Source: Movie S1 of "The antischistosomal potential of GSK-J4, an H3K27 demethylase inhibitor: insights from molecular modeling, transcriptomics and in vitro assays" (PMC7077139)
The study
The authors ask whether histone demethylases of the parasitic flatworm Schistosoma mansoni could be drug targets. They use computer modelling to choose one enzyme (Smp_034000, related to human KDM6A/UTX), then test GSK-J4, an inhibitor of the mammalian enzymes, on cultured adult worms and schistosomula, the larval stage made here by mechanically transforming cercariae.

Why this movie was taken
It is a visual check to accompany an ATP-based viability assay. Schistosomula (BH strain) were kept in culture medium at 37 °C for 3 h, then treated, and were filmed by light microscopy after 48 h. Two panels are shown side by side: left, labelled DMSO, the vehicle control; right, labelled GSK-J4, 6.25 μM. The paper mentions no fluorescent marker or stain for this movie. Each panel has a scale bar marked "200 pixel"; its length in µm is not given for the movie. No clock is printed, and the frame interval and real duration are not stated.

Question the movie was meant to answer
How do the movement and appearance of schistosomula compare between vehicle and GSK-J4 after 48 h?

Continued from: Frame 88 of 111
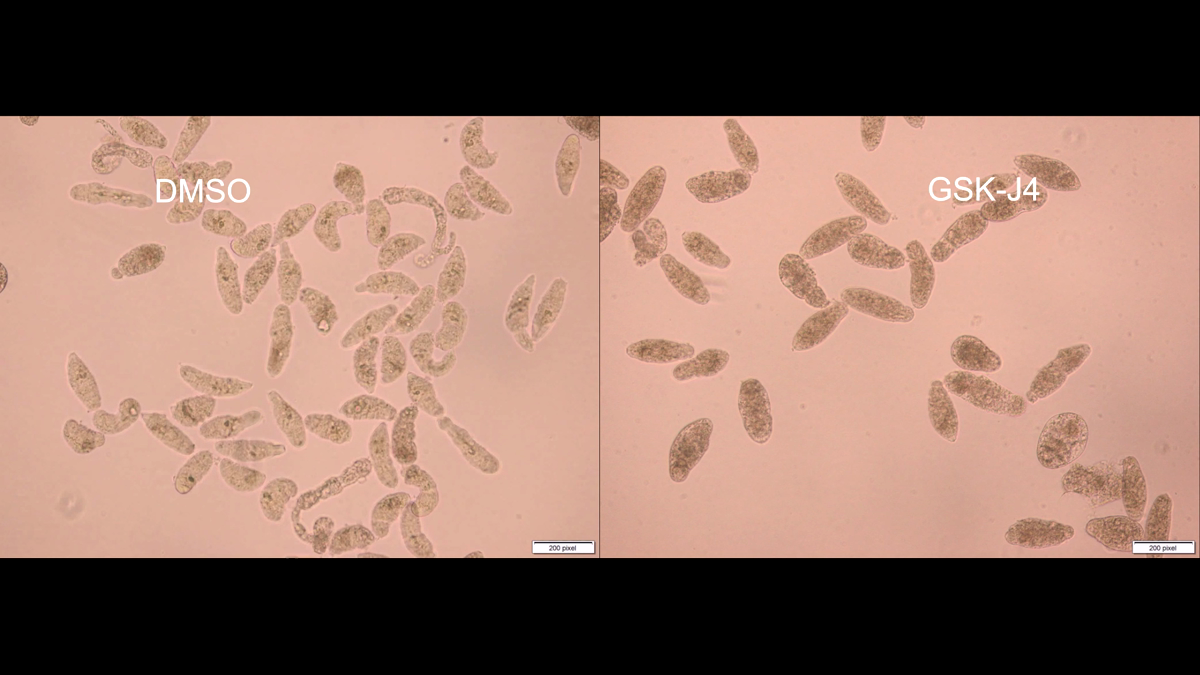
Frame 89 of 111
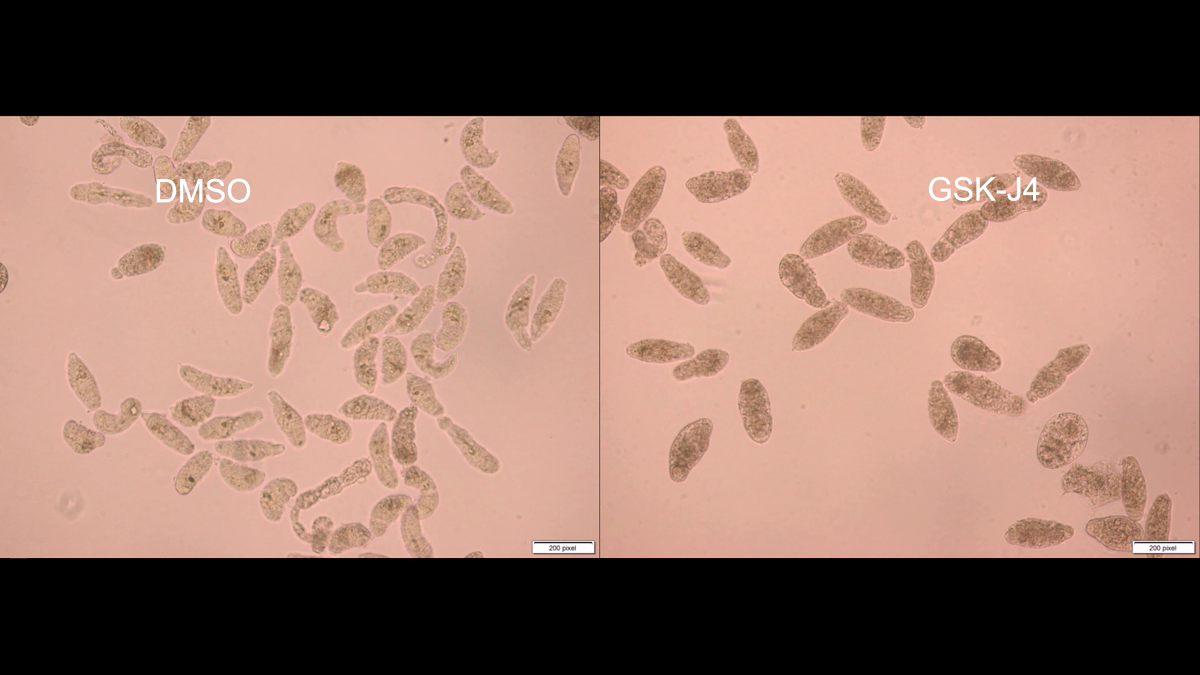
Several vehicle larvae change shape within this single frame. Near the top of the main cluster, an arched larva pinches the tip of its lower end into a small, rounded knob, probably as a local band of circular muscle tightens behind it. In the lower-left group, the constricted larva's blurred lobe comes into focus and ends in a rounded tip, which fits either squeezing or tilting back into view. The horizontal larva's knob, the hook and the isolated larva's pinched lobe persist. Because many bodies shift at once, this frame is probably one of the recording's larger steps, so the changes cannot be called fast.

The GSK-J4 larvae keep their outlines across the same step, which makes their stillness more informative here than over an ordinary frame. They also show why a held posture is weak evidence of muscle activity. One of the paired larvae at the left of the GSK-J4 group has a marked waist, and the larva below it has a narrowed end containing rounded, vesicle-like structures, yet both stay fixed. Their muscle may have locked in contraction, or the tissue may have set or collapsed into these shapes after muscle function failed; the outline cannot tell which. Many treated margins remain continuous despite coarse, granular interiors, so lost movement does not require an obviously ruptured body surface.

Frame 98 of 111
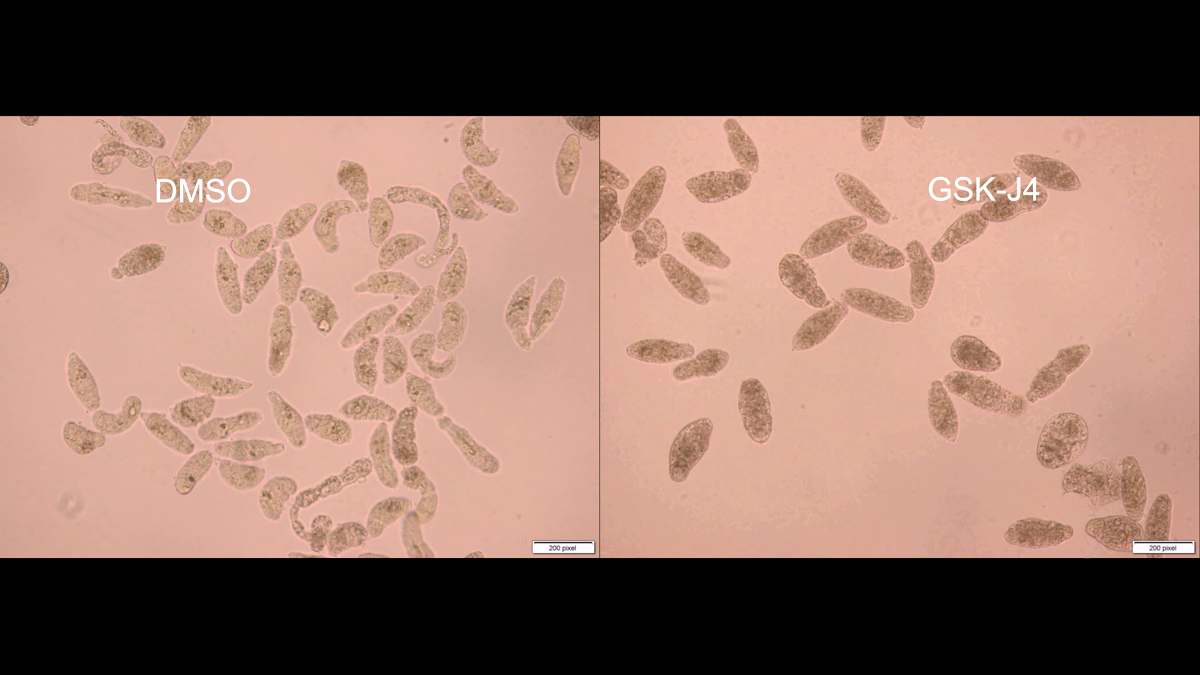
The vehicle larvae keep reshaping gradually, each in a different way. The arched larva near the top loses the small knob at its lower end, which smooths back into a taper as a local band of circular muscle probably lets go. In the lower group, the bent animal beneath the dark, granular larva opens its curve and narrows near mid-body, and the larva touching it stretches and blurs, probably by tilting. The constricted larva in the lower-left group stays long and waisted, but its rounded tip shrinks back and internal material extends through the narrowed part. These changes build over many frames and do not occur in unison, so they are not explained by one recording step. The longer isolated larva keeps its pinched lobe and shortens only slightly.

No GSK-J4 larva changes shape over the same interval. Even the waisted and smooth-edged animals keep their outlines and internal granules in place, and the one displaced at the lower edge slides back almost to its starting position without deforming. This strengthens the evidence for lost motility, though not for death over paralysis.

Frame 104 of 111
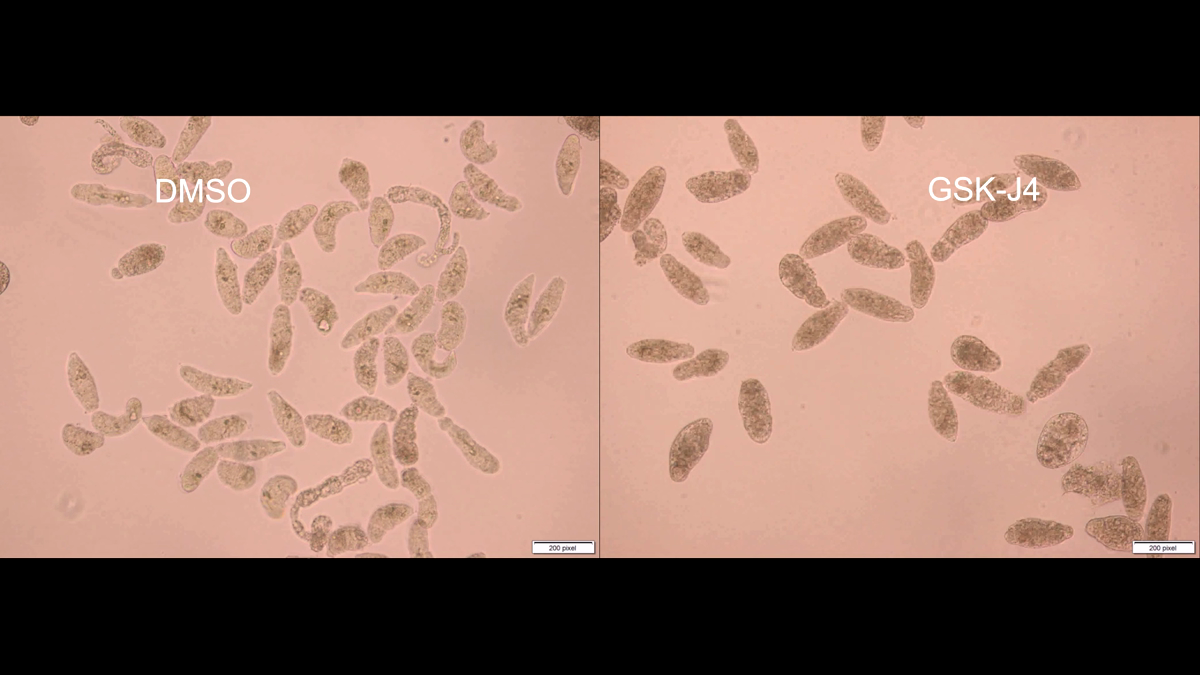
The vehicle larvae shorten strongly and release constrictions late in the recording. In the lower-left group, the waisted larva starts to shorten in the last few frames, its end blurs, and in the final frame it loses the waist and is about a quarter shorter and stouter. Longitudinal muscle probably draws the body in as a local band of circular muscle lets go, although its blurred end means tilting could account for some of the loss. A neighbour in the same group pulls in its pointed end and rounds up, becoming about 10% shorter. The longer isolated larva's pinched-off lobe merges back into a smoother outline. The bean-shaped larva beside the beaded form smears along its lower margin at the end while the beaded form stays sharp, which suggests that the larva itself was moving. The final frame is one of the recording's larger steps, so the completion of these changes gives no speed, but the shortening had already begun before it. The dark, granular vehicle larva again keeps its shape.

The GSK-J4 larvae show no matching release: waisted bodies stay waisted, and the vesicle-filled ones neither recover nor break down further. That makes their constrictions look fixed rather than part of a contraction cycle, but paralysis and death remain indistinguishable.

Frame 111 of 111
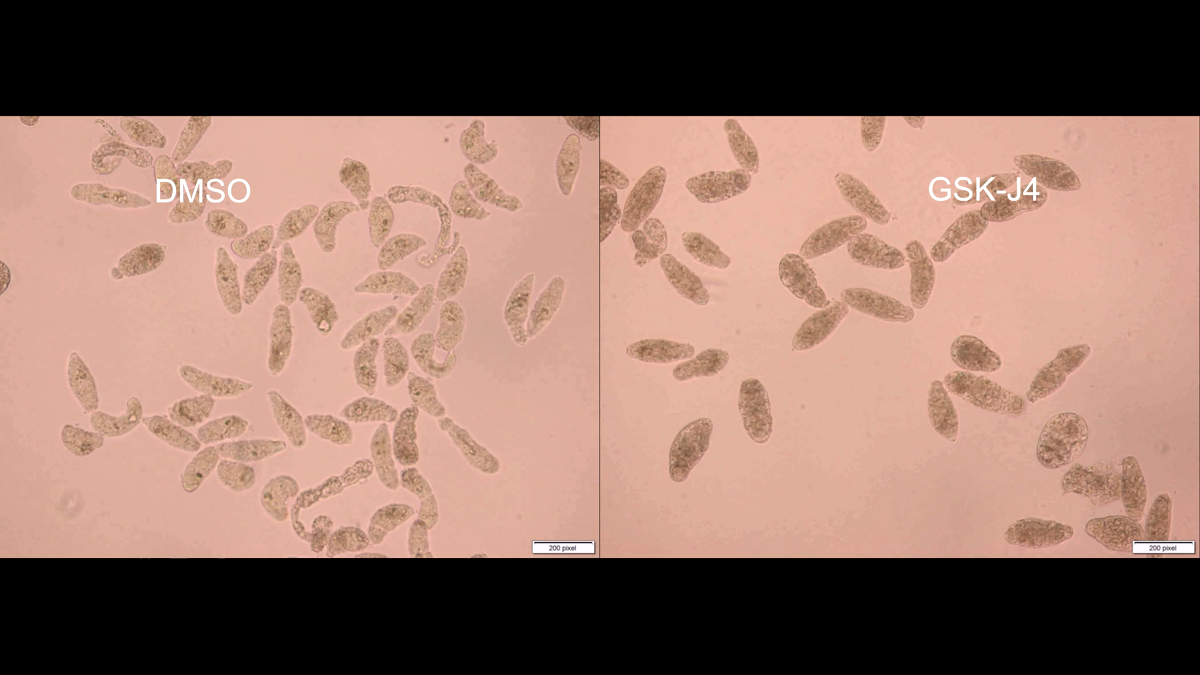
The vehicle larvae are still reshaping as the movie ends, so activity lasts through the whole recording. Below the dark, granular larva, the bent animal softens a crease near mid-body over a few frames and then holds an even arc. A local band of circular muscle probably relaxes while longitudinal muscle keeps the bend. In the lower-left group, the larva that had just lost its waist comes fully into focus and is still about a quarter shorter than before. Tilting therefore does not explain that change, and longitudinal contraction is the better reading. Its rounded neighbour stays short, and the bean-shaped larva's smeared margin clears. The hooked larva and isolated pair largely hold their postures.

No GSK-J4 larva contracts, relaxes or breaks down further, even at this last step. A few have slid or turned slightly since the start, the stout isolated one by about four degrees, but each keeps its outline and granule pattern, as passively carried bodies would. The movie therefore shows lasting loss of visible motility with opaque, granular and sometimes ruptured tissue at 48 h. Death is a plausible reading, but the ATP assay must test viability, and neither identifies the enzyme hit.

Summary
Schistosomula move by setting circular and longitudinal body-wall muscle against fluid-filled tissue beneath a syncytial tegument, with nerves coordinating the layers. Frame numbers are the only times available. Vehicle larvae bent and lengthened by frames 10-16. One slender larva then shortened by about 30% between frames 20 and 44, forming a waist and losing it at 44. The longer isolated larva lengthened to about 101 pixels by 57, drew out a neck, then shortened to about 63 by 111 while its width nearly doubled, as a fluid-filled body would. Other larvae formed and released knobs from 74 to 104, and one in the lower-left group shortened by about a quarter at 101-104 and stayed short. Circular muscle probably made and released the constrictions, while longitudinal muscle bent and shortened the bodies. The recording takes a larger step every 15 frames (14, 29, 44 and so on to 104), so abrupt changes there give no contraction speed. GSK-J4 larvae were opaque and coarsely granular from frame 1, some ragged or vesicle-filled, and kept the same shapes through 111. A few slid or turned slightly, one by about four degrees, as undeformed bodies, probably passively. Their injury therefore preceded filming, and its course was not recorded.

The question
The movie answers the comparison clearly for these fields. After 48 h, many vehicle larvae still contract and relax, and most have fairly translucent bodies with smooth margins; compare frames 1, 30, 73 and 111. GSK-J4 larvae are darker, more granular and sometimes ruptured. Once whole-body sliding and turning are allowed for, the treated bodies at 111 still match frame 1, whereas active vehicle larvae do not. One isolated, opaque vehicle larva is just as still, so a few animals fail without drug, and healthy larvae also pause; the evidence is the whole record, not any short stretch. The result agrees with an earlier screen in which 10 µM GSK-J4 for 72 h impaired schistosomula movement and appearance (PMC6881072). The movie answers drug action only partly: one field per condition, unknown duration and no stain cannot separate paralysis from death, give a dose response, or show that Smp_034000 was the enzyme inhibited.

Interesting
1. Smooth-edged GSK-J4 larvae are as still as ragged ones. Neuromuscular or energy failure may precede tegument rupture. I am confident of the absence of contraction, but unsure of the order. Filming from 0 to 48 h with a membrane-exclusion dye, then washing out the drug or applying a muscle stimulant, would test order and reversibility.

2. Some GSK-J4 larvae keep waists that never release (frames 1-111), whereas several vehicle waists come and go. This could be locked contraction or collapsed tissue. The fixed shape is clear, the cause a guess. Another histone demethylase inhibitor, acting on LSD1, left schistosomula without intact muscle layers after 48 h (PMC7329083), so actin staining and electron microscopy could show whether muscle bands here are intact and shortened.

3. One vehicle larva holds a hook from about frame 59 to 111 while others cycle. Longitudinal muscle may sustain tone there, or the animal may be pausing or locally injured. Confidence is low, from one animal. Longer filming with a timestamp, plus tracking curvature in many larvae, would show whether such holds recur and release.

